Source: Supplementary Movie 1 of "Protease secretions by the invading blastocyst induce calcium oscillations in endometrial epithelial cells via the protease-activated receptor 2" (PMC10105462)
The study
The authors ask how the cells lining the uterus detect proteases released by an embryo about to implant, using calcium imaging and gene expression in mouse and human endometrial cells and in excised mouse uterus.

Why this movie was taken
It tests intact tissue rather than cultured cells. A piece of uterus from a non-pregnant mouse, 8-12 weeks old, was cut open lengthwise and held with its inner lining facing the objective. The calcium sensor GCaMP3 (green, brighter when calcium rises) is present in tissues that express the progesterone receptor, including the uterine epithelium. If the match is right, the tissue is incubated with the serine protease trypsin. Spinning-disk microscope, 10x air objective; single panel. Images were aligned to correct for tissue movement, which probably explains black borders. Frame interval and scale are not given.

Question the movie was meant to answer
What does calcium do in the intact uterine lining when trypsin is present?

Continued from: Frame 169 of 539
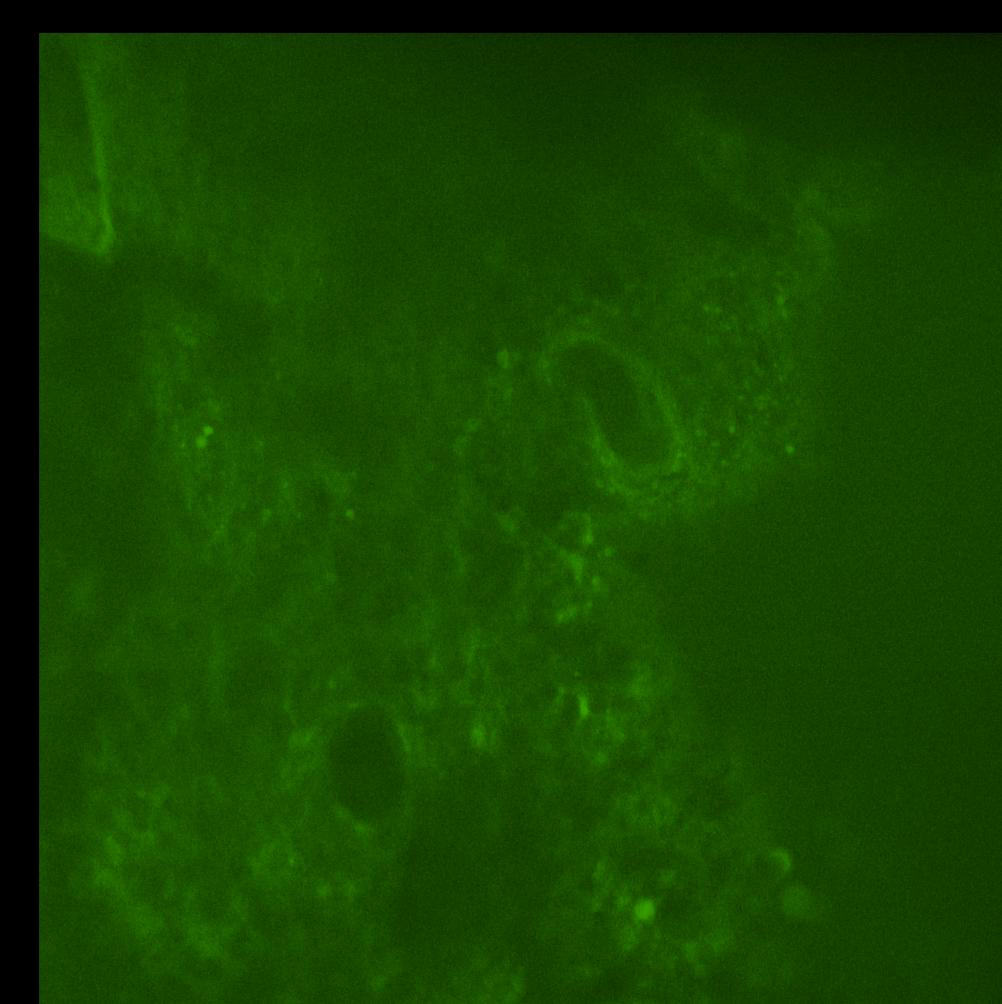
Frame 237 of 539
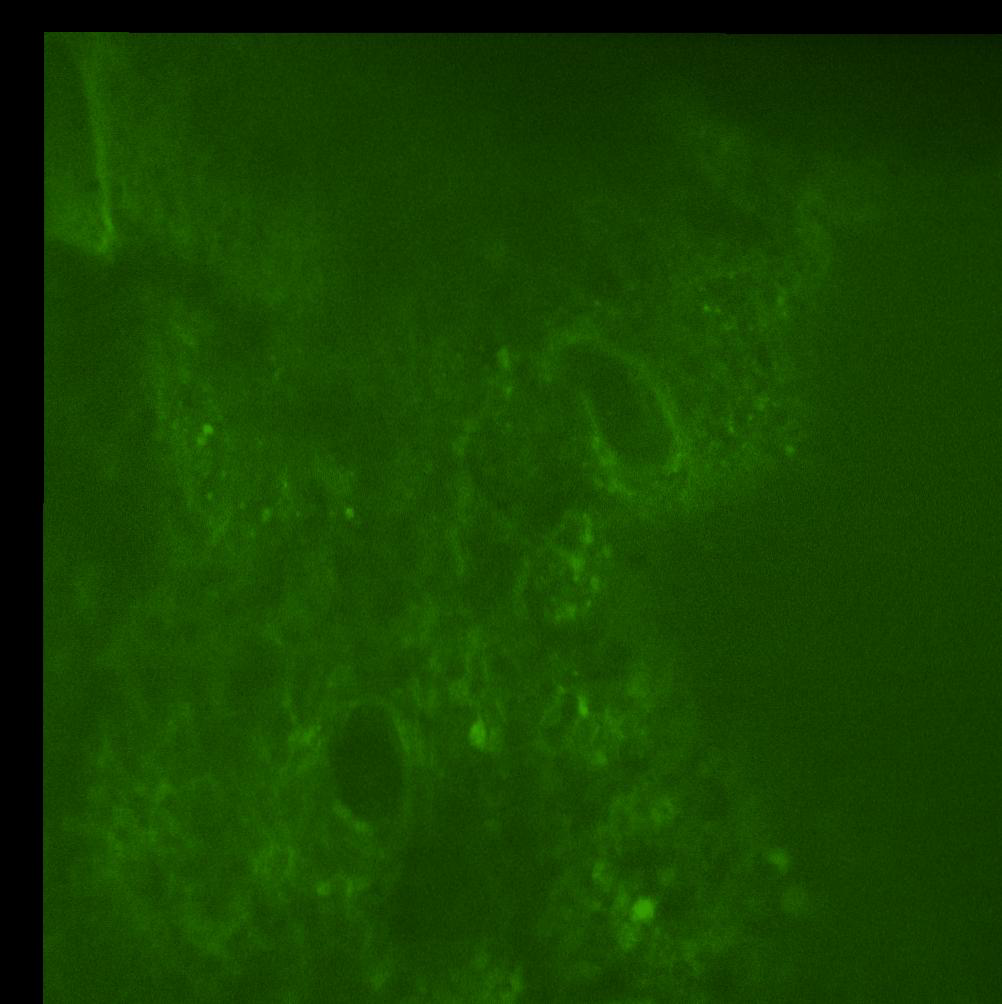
Brief transients continue, though no coordinated response forms. Two hazy cells at the tissue margin fire in turn, one from 176 to 184 and another a little nearer the large gland from 192 to 199, both having fired earlier. The round cell on the large gland's inner side spikes at 223. The segment of the smaller pit's wall farthest from the large gland rises again from 212 to 226, longer than its neighbours' spikes, and clears. Repeats at the same sites, with adjacent tissue unmoved, fit cells that refill their stores and release again.

A different change builds slowly: one cell or tight group between the smaller pit and the margin-side clusters has been brightening gradually and climbs by more than half again between 169 and 237, without a jump, a plateau or a decay. That course is unlike a release transient. Slow tilt into focus, gradual injury with calcium overload, or sustained entry could each produce it.

Focus drift is certainly present, since the large gland's wall and the patch beyond the smaller pit soften and the loosened bodies at the margin lose their outlines. The round cells far from the margin barely change, so they are probably sensor-rich or chronically high in calcium.

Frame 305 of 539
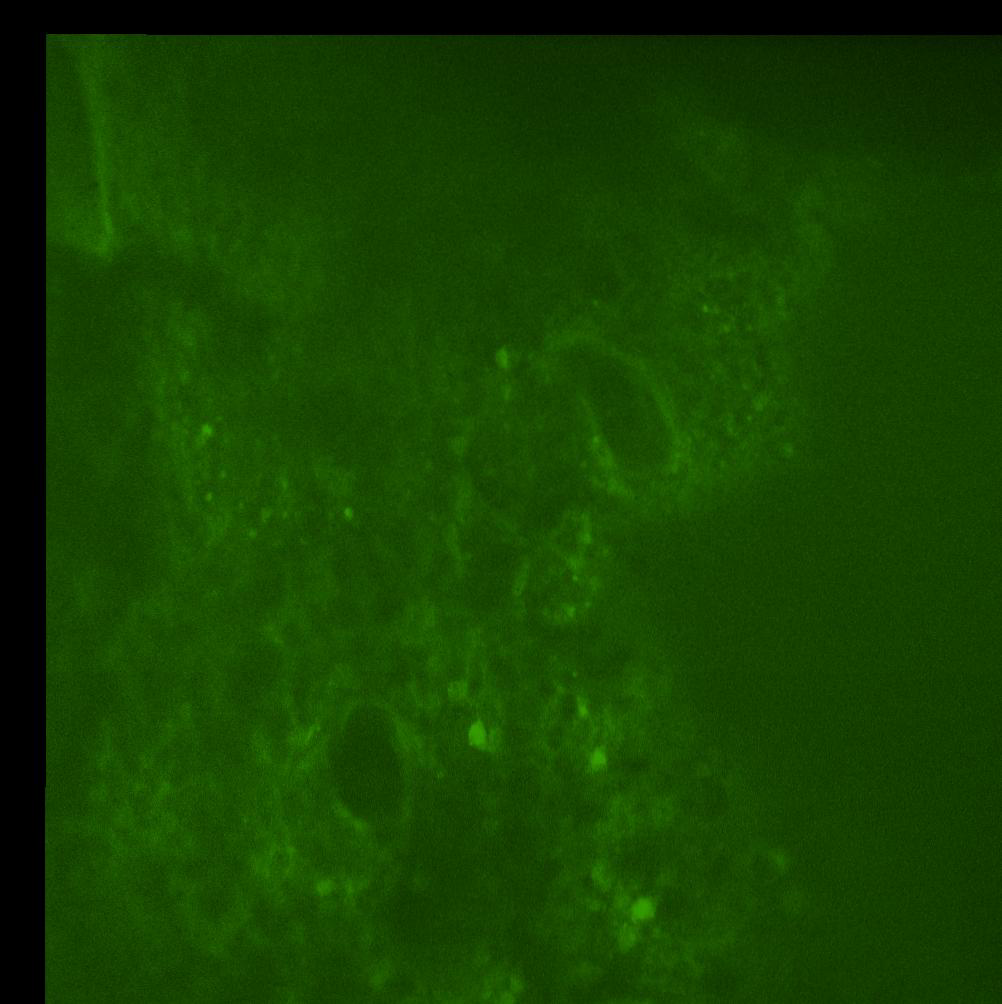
Another cell switches on in a strong calcium transient, in the margin-side cluster just beyond the cell that has grown bright beside the smaller pit. It is a dim spot through 294, jumps about 30% in GCaMP3 near frame 301 and is still high at 305, while its neighbours hold nearly steady. A jump that abrupt in one cell fits release from stores better than slow drift; only its onset is visible here.

Several familiar sites fire again. The spot at the field's lower edge, last active near 96, gives a second transient of similar size from 281 to 289. A hazy margin cell repeats at 287, and the round cell on the large gland's inner side spikes near 242 and 301 on top of a slowly rising baseline, so calcium rather than focus explains its brief changes. The far end of the smaller pit's wall brightens around 280, again without any change in the opening.

Repetition at fixed sites over hundreds of frames shows that these cells stay able to refill and release their stores. The persistently bright cell keeps climbing slowly instead. Firing therefore remains local and asynchronous, with no spread across the epithelium that could be assigned to trypsin.

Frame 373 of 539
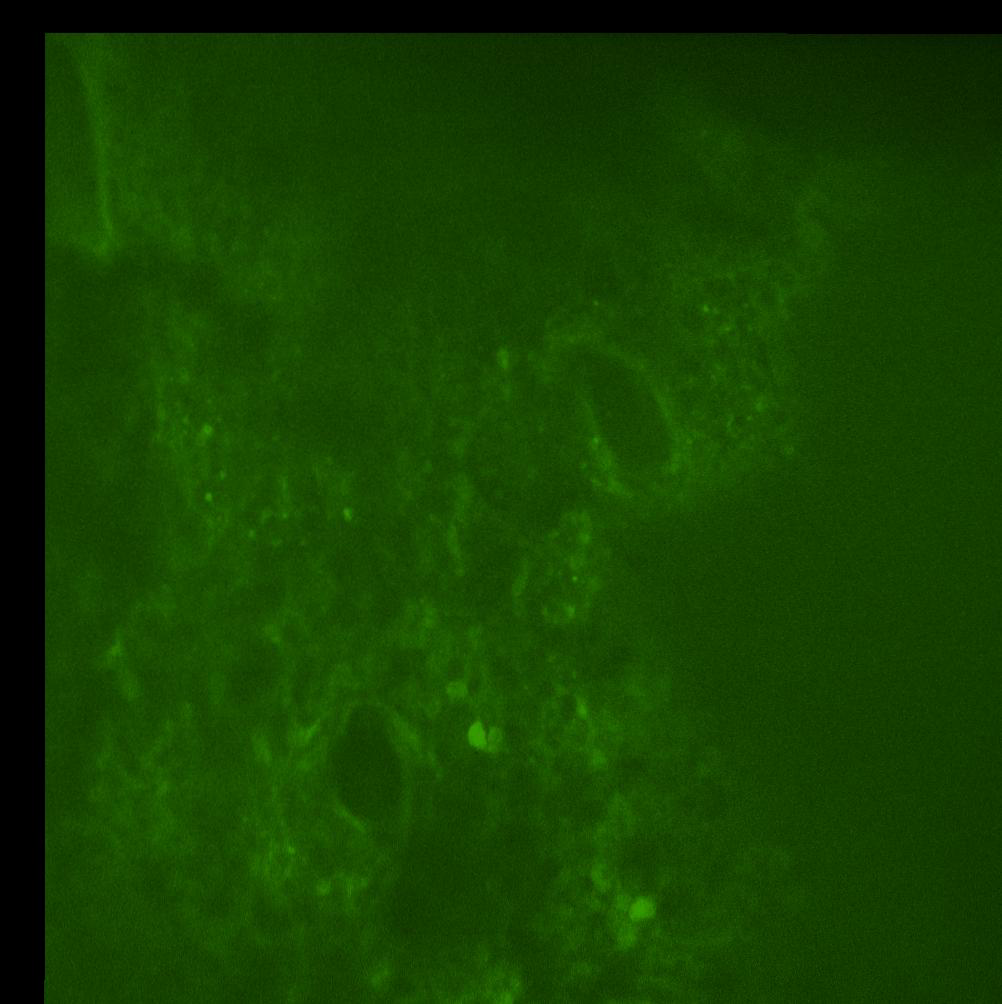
The cell in the margin-side cluster completes its calcium transient: its GCaMP3 signal falls by half at 316 and is close to its surroundings soon after. A cell in the patch near the field's lower edge gives a larger one, up about a third, rising by 321 and falling by half at 342, well inside the tissue.

Far from the margin, a spindle-shaped cell is bright at 328, half gone at 341 and lost by 350. Near the tissue's far side a faint elongated patch rises at 356, and a cell touching it brightens about nine frames later, at 365; both are still raised around 373, which could be slow local spread between two linked cells. Higher along that side, two spots on one strand flash almost together near 338 and 354, the strand lighting along its length, so this may be one long cell. These shapes hint at stroma or muscle rather than luminal epithelium, but that is a guess.

The smaller pit's wall fires again at its far end from 339 to 352, and a patch in the mesh beside the pit at 344. The persistently bright cell shows a dark cleft, so it is probably two abutting cells. Activity is thinner than before but still scattered, and any link to trypsin is unproven.

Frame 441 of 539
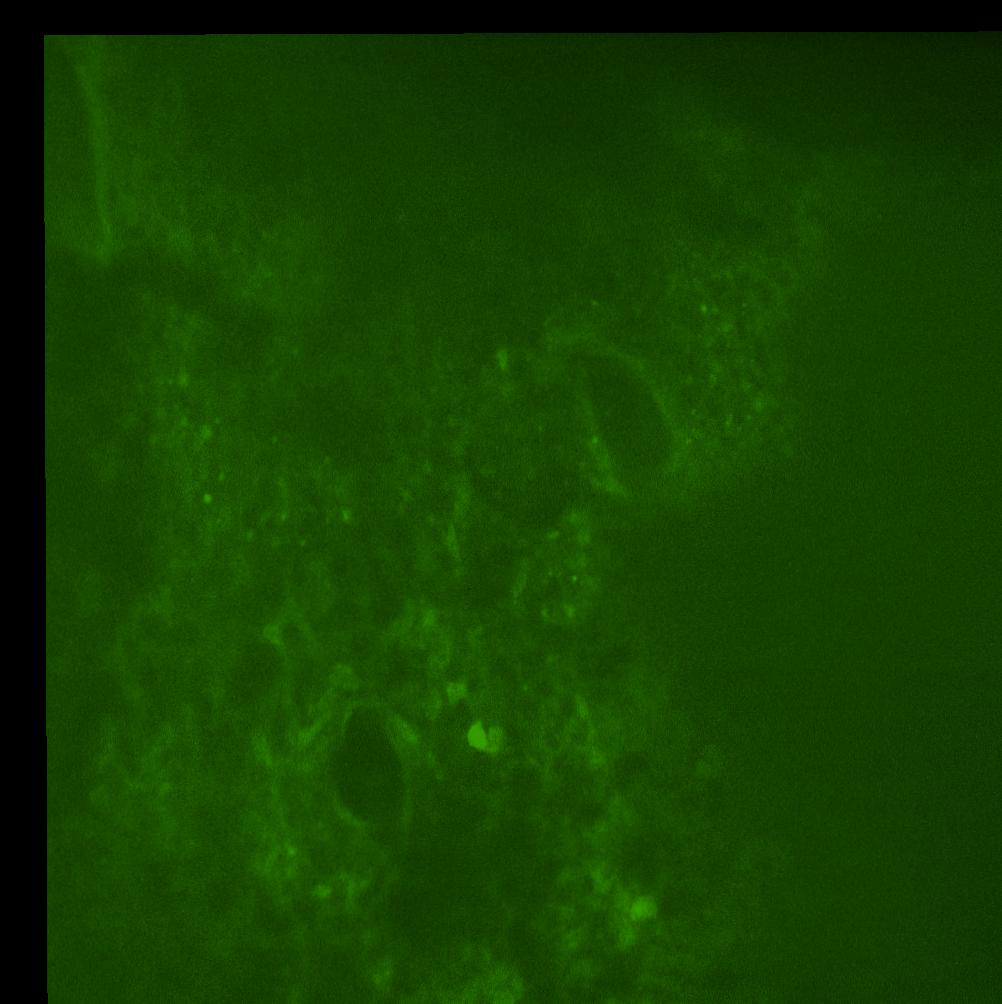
Several cells fire in this interval, each alone or with one close partner. The cell near the tissue's far side clears its calcium, half gone at 378 and level with its surroundings by 384. The fainter patch beside it clears too, then fires again from 394 to 418 while the first cell stays dark, so these are probably two linked cells that can also act separately.

A small round cell among the far-side strands switches on at 386, up about a fifth, and decays slowly to half by 409. A spot in the dim hollow beside the smaller pit rises from 395 to 421, and a small cell at the top of the cluster below the large gland from 384 to 402. The two spots on one far-side strand repeat, near 391, 408-412 and 424-429, the upper usually leading by a few frames. The wall at the far end of the smaller pit rises weakly around 396.

Some of these signals last more than twenty frames, longer than most earlier spikes, which would fit slower clearance or some entry from outside. The two abutting cells stay bright without decay. Strands above the smaller pit resolve into a clearer mesh while speckles along the large gland's inner wall soften, so slow tilt continues. No coordinated response forms.

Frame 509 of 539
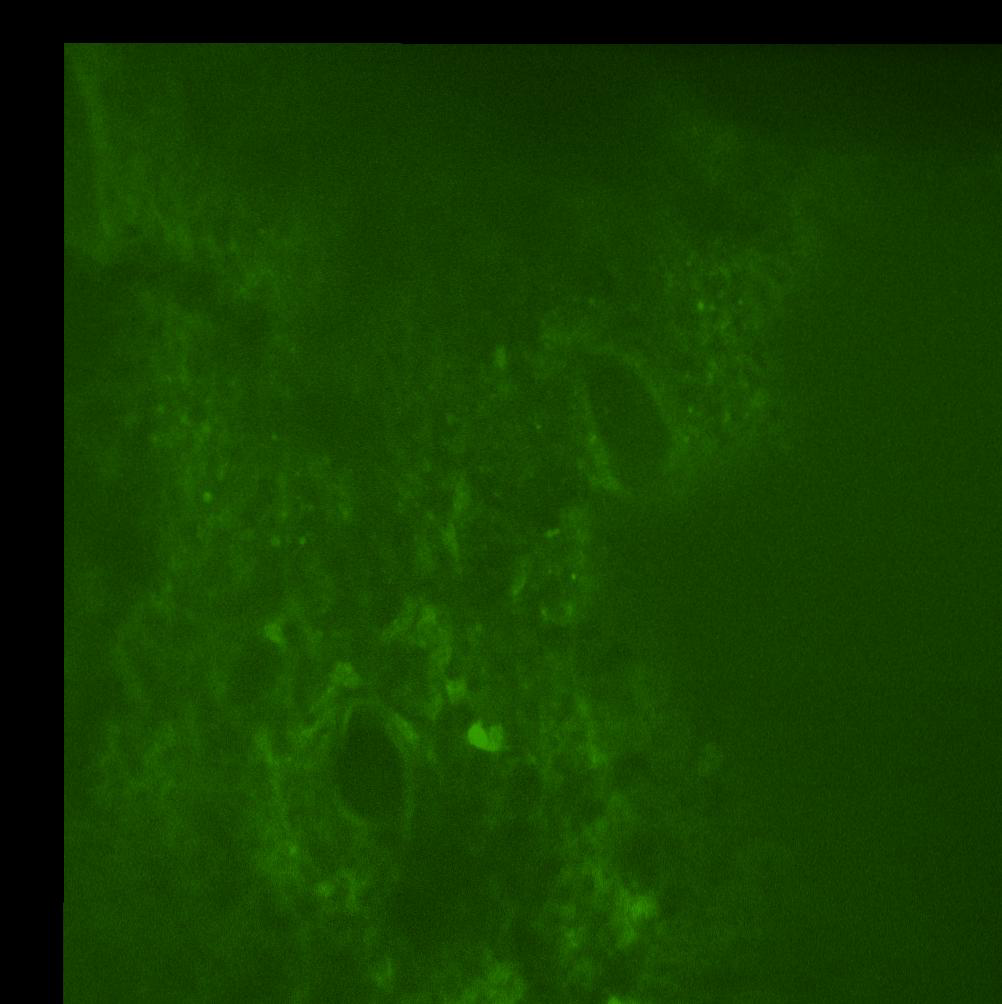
The cell in the patch near the field's lower edge fires the strongest transient of the recording so far: GCaMP3 rises over 40% within a few frames, peaks at 449 and falls by half at 465 while the surrounding patch barely changes. It is the same site that fired near 325, and it lies inside the tissue, so drift across the edge is not needed to explain it. Release from stores followed by pumping, repeated once the stores refill, fits better.

Beside the smaller pit, an arm of the mesh lights at 474 and the adjoining strand along the pit's rim at 477, outlasting it to 493. That order over a short distance could be local spread, or two cells firing by chance. A small cell in the cluster below the large gland fires from 466 to 487, and a far-side strand spot near 460 and 503. At the field's lower edge a second spot switches on at 503 and is still bright at 509.

The two abutting cells stay bright, though their cleft is less distinct, and the large gland's wall softens as the alignment offset grows, so drift explains those changes. Cells can still mobilise calcium this late, but only here and there, with no tissue-wide response to trypsin.

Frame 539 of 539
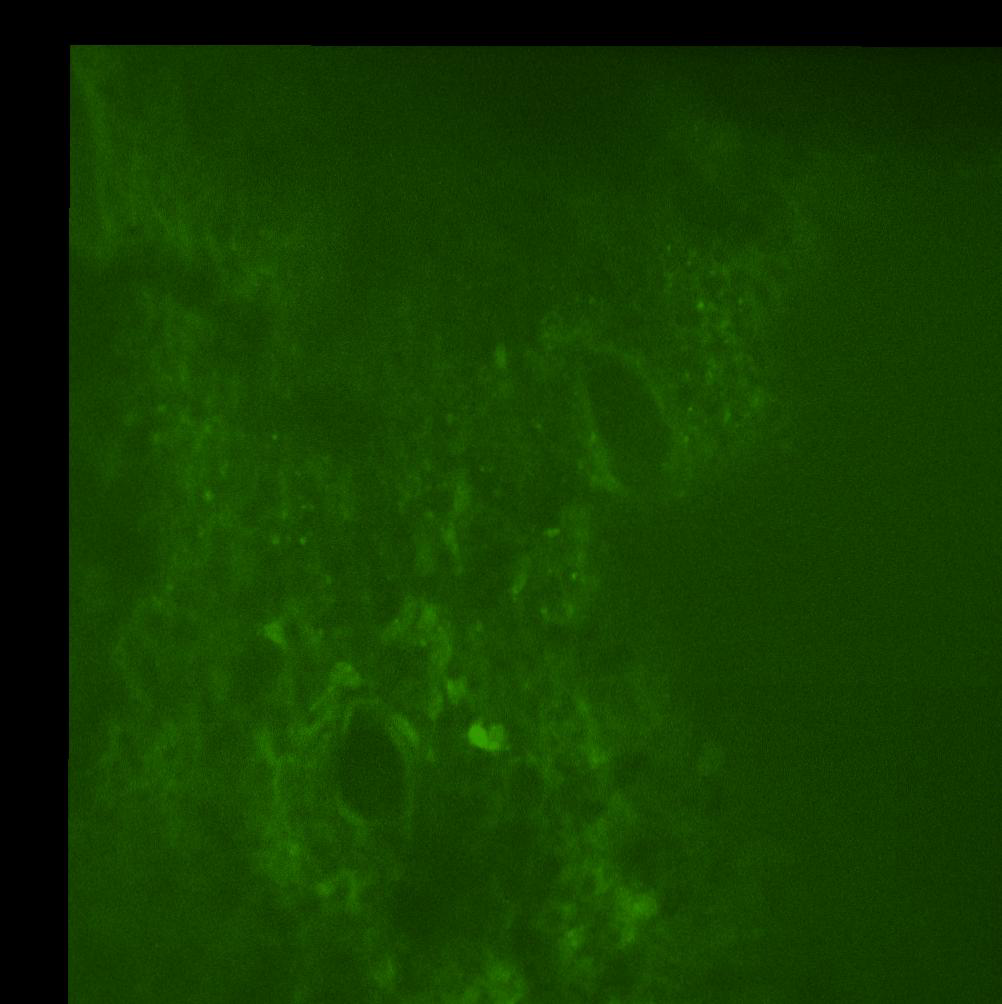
The lining ends the recording with sparse, single-cell firing and no coordinated calcium response. The spot at the field's lower edge falls by half at 518 and is gone a few frames later, a rise and loss like those elsewhere, although it sits right at the edge. A patch in the mid-tissue mesh rises from 517 to 529, the margin-side cell that fired near 303 gives a weaker repeat at 530, and a far-side strand spot flashes at 531. The two abutting cells beside the smaller pit stay bright, and their cleft sharpens again, so its earlier blurring was probably optical.

Across the movie, many scattered cells raised calcium briefly and cleared it, often more than once, including cells in the smaller pit's wall, while nothing swept the epithelium. Firing was densest in the first third and thinned later; bleaching and drift may hide some late events. If trypsin was present throughout, receptor-driven oscillation that slowly desensitises would fit, but so would spontaneous firing that runs down. The movie alone cannot separate these without a known addition time and comparison with plain solution.

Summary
The uterine lining is an epithelial sheet with glands over stroma and muscle. In cultured human uterine epithelium, trypsin acts through PAR2 to release stored calcium and then drive oscillations; some primary cells also fire without it [PMC8381647]. Here no rise swept the tissue. GCaMP3 fell over the first frames in tissue and bath together, which probably reflects illumination, bleaching or focus.

Scattered cells fired throughout, from at least frame 16: some 220 brief rises at roughly 100 sites, about half firing more than once. Each rose within a few frames and fell by half in about 3 to 25 frames, fitting release and clearance. Strong examples are at 84, 109, 303, 325 and 449. Cells in the smaller pit's wall fired repeatedly; the large gland's wall was almost silent. Neighbours did not fire together more often than chance, apart from a few local pairs. Firing thinned from nearly one event per frame early to about one in four or five late. Two abutting cells beside the smaller pit brightened slowly through the whole movie while the tissue drifted through focus.

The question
The movie answers partly. If trypsin is present, calcium in this lining rises in many scattered cells, briefly, repeatedly and out of step, with no tissue-wide wave. It cannot show that trypsin causes the firing: its addition time is unknown and the match to this file is uncertain. The paper's three other recordings of this tissue, taken under other conditions that the frames do not label, also show brief asynchronous rises, plentiful in two and sparse in the third, so such firing is not peculiar to this movie. The late thinning may be desensitisation, run-down, bleaching or drift. Whether each firing cell is luminal epithelium is also unclear.

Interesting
1. The smaller pit's wall, at the end farther from the large gland, fires about every 60 frames, near 48, 84, 139, 219, 279, 346, 396 and 477. An arched segment of rim fires at 44-55 and again at 477-493. I am confident of the repeats. If the pit is a gland, its epithelium oscillates; if it is a vessel, the arched cells could be muscle or pericytes. Staining the same piece for epithelial and muscle markers would decide.

2. Two spots on one far-side strand flash every 20-30 frames, the upper usually 2-3 frames ahead. This may be a wave along one long cell or coupling between two; the correlation is modest. Cells at 328 and 356-373 are also elongated, so stroma or muscle may produce some transients. Restricting GCaMP to epithelium, and a gap-junction blocker, would test this.

3. The abutting pair climbs steadily from the start to 539, with no jump or decay. Slow focus drift, injury or sustained calcium entry could explain it; I am confident of the climb, not the cause. A calcium-insensitive reference protein, a death dye and calcium removal would separate these. The smaller pit also narrows by about a tenth, mostly before 169, from drift or muscle tone.

